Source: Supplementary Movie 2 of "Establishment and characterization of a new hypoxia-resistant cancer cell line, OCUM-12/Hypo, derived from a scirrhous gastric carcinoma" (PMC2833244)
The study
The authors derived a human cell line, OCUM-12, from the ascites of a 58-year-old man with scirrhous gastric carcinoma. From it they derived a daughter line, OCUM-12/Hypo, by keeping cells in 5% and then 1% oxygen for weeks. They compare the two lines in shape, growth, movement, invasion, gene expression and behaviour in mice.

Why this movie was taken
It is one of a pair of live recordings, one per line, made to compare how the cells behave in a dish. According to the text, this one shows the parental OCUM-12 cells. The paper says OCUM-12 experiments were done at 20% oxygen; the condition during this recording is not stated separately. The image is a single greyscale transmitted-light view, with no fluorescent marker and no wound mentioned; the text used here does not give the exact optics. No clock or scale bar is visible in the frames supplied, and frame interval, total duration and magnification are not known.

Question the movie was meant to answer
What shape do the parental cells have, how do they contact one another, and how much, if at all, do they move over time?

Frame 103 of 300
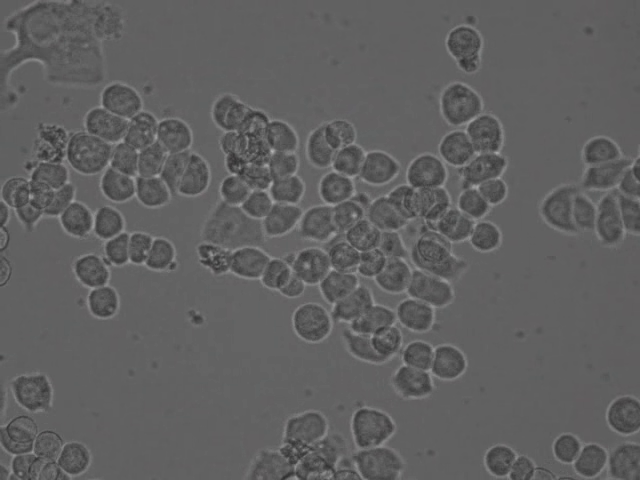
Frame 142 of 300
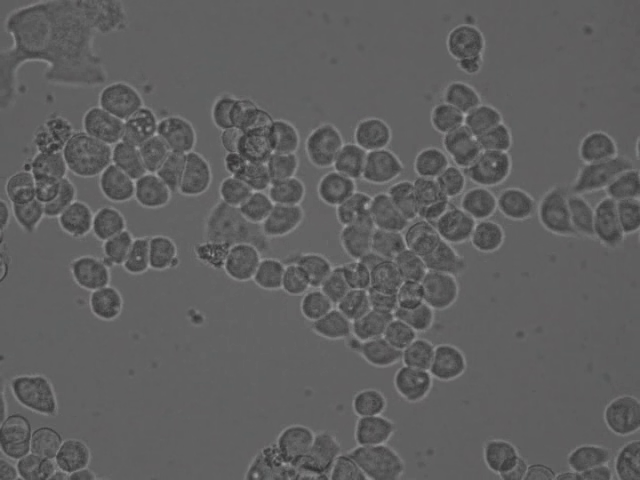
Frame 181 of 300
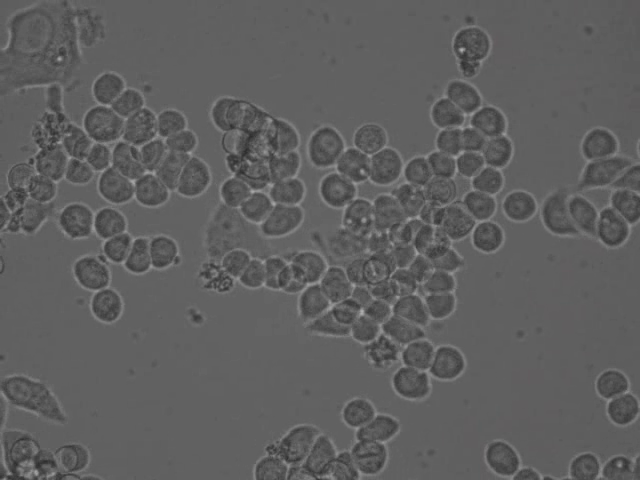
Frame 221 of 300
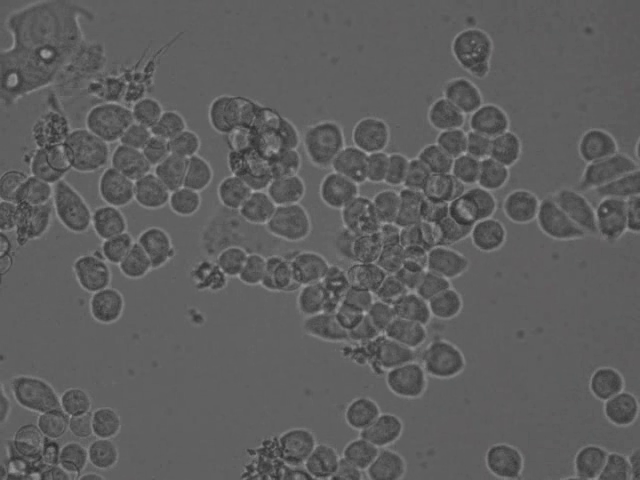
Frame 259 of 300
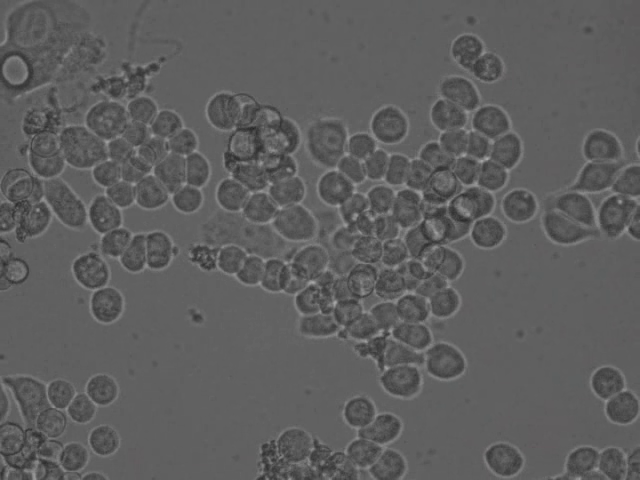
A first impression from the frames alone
One cell splits into about four bodies, then three merge back into a large cell. Seen: an unusually wide cell rounds, shows a bent dark line rather than a straight bar, and becomes about four bodies near 181. By about 190 three have rejoined as one large cell with a process, leaving one small daughter that rounds up. Known: multipolar divisions in cultured human cells often end in failed cytokinesis and multinucleated products. Inference: a probably polyploid cell attempted a multipolar division and mostly reversed it, a route to new polyploid or aneuploid variants in this line. Neither spindle nor DNA is labelled, and severe blebbing could mimic the four bodies.

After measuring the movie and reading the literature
Cancer cell splits several ways, then mostly rejoins
One unusually large stomach-cancer cell, the only such case seen, divided into at least three pieces at once, but within three successive pictures all except one piece had become a single large cell again, which was still there when the film ended.

The cell at the left edge of the left island is the widest in its group from the first frame and stays single. Rounded for division, it covers 1.4-1.5 times the area of a normal neighbour in metaphase. The neighbour shows a straight plate and divides in two; the large cell shows only a faint line, oblique and then bent.

The file is 100 distinct images repeated to make 300 frames, so the division occupies few time points. At 178 the cell is round. At 181 three bordered bodies of about 460-660 px stand in its place. A dark line crosses the largest, but the seam measure does not support a fourth body. At 184-187 one body partly overlies another. At 190 all but the bottom one are a single smooth cell.

Overlap is the main alternative. A fixed-line seam index falls from 28-34 to about 10, but creeps back to about 20 in some later images, near the bottom of the normal sister range. A position-free test is clearer: strong bright ridges of 5-9 px in the three divided images, and none in 20 of 20 images afterwards. Overlapping cells here leave rings, as the small daughter and an ordinary sister pair do; the product has none. Hand-drawn areas vary too much to add weight.

I accept the observation for three bodies, and division into at least three with loss of all but one furrow at about 85%. Multipolar spindle, raised ploidy and several nuclei are inferences; nothing is labelled. Regression and fusion cannot be separated. A contribution to new variants of the line is untested: the large cell does not divide again in view, and the small daughter stays rounded while it can be followed.

This is one event. Of eight divisions followed in the main movie, seven gave two daughters. None was noticed in coarse viewing of the Hypo movie, which could miss one. There is no rate and no comparison between lines.

The source passages and Figs 2, 4 and 6 do not report it, though the paper gives a raised, variable chromosome number and a p53 change, a background in which such divisions are expected. The sequence is already described: three- and four-way divisions with re-fusion in confined HeLa cells, similar fusions after chrysotile, and spontaneous tripolar mitosis with failed cytokinesis in MCF10A. It is a clear example of a known failure, not a new phenomenon.

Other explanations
(1) Separate cells overlapping rather than rejoining, about 7%. For: the middle body lies over the right one at 184-187. Against: overlapping cells here leave a dark ring (this event's small daughter from 193; an ordinary sister pair at 127-130 that separates again); the product has none, and its strong ridges are 0 in 20 of 20 images.
(2) Bipolar division with a large, briefly lobed daughter, about 7%. For: ends as 1+1, and the doubtful fourth body could be a spreading lobe. Against: three bright-bordered bodies of 460-660 px, and a strong middle-right seam for three images.
(3) Fusion with an older neighbour, or death, about 1%. The bodies lie in and around the mother's place; the product stays smooth for over 100 frames.
(4) Movie artefact, under 1%: duplicates are regular and neighbours continuous.

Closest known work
NEAREST: PMC3382600 (opened by keyword): confined HeLa cells make three- and four-daughter divisions whose daughters re-fuse, including a four-way division with fusion at 60 min (Fig. 2d). Same sequence; differs in line and in imposed confinement.
PMC4891019 (opened by keyword): after chrysotile, RPE-1 and LC-HK2 cells divide into 2-4, often followed by fusion, including three fusing to two. Same end result; differs in treatment.
PMC13325660 (opened by keyword): spontaneous tripolar mitosis in MCF10A, with polyploid progeny attributed to failed cytokinesis. Untreated, with DNA evidence.
PMC6721694 (opened by keyword): MGC-803 and MCF-7; spontaneous cytokinesis failure about 0.3-0.4%, more after heat, with multipolar divisions.
PMC2289843 (opened by keyword): labelled multipolar mitoses; chromosome fate rather than rejoining.
OCUM-12 search: no matching report in the titles and openings returned. LEFT AS NEW: only one more example, in this cell line.

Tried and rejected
Peak-brightness profile: texture gave similar peaks before and after, so it did not discriminate. Fixed-line seam index: clear at 190-199 but partly overlapping normal sister seams later, so a position-free ridge test was added and agreed with rejoining. Area conservation: hand outlines vary too much (1,120 to 1,453 px), so it is no longer used as a main argument. Four bodies: not supported by the seam measure, so not claimed. Two possible extra cases rejected: a long-rounded main-movie cell (91-151) gave two ordinary daughters; a Hypo cell (235-283) gave two daughters with a small body between them at 253-256. Real time is unknown and no rate is given.

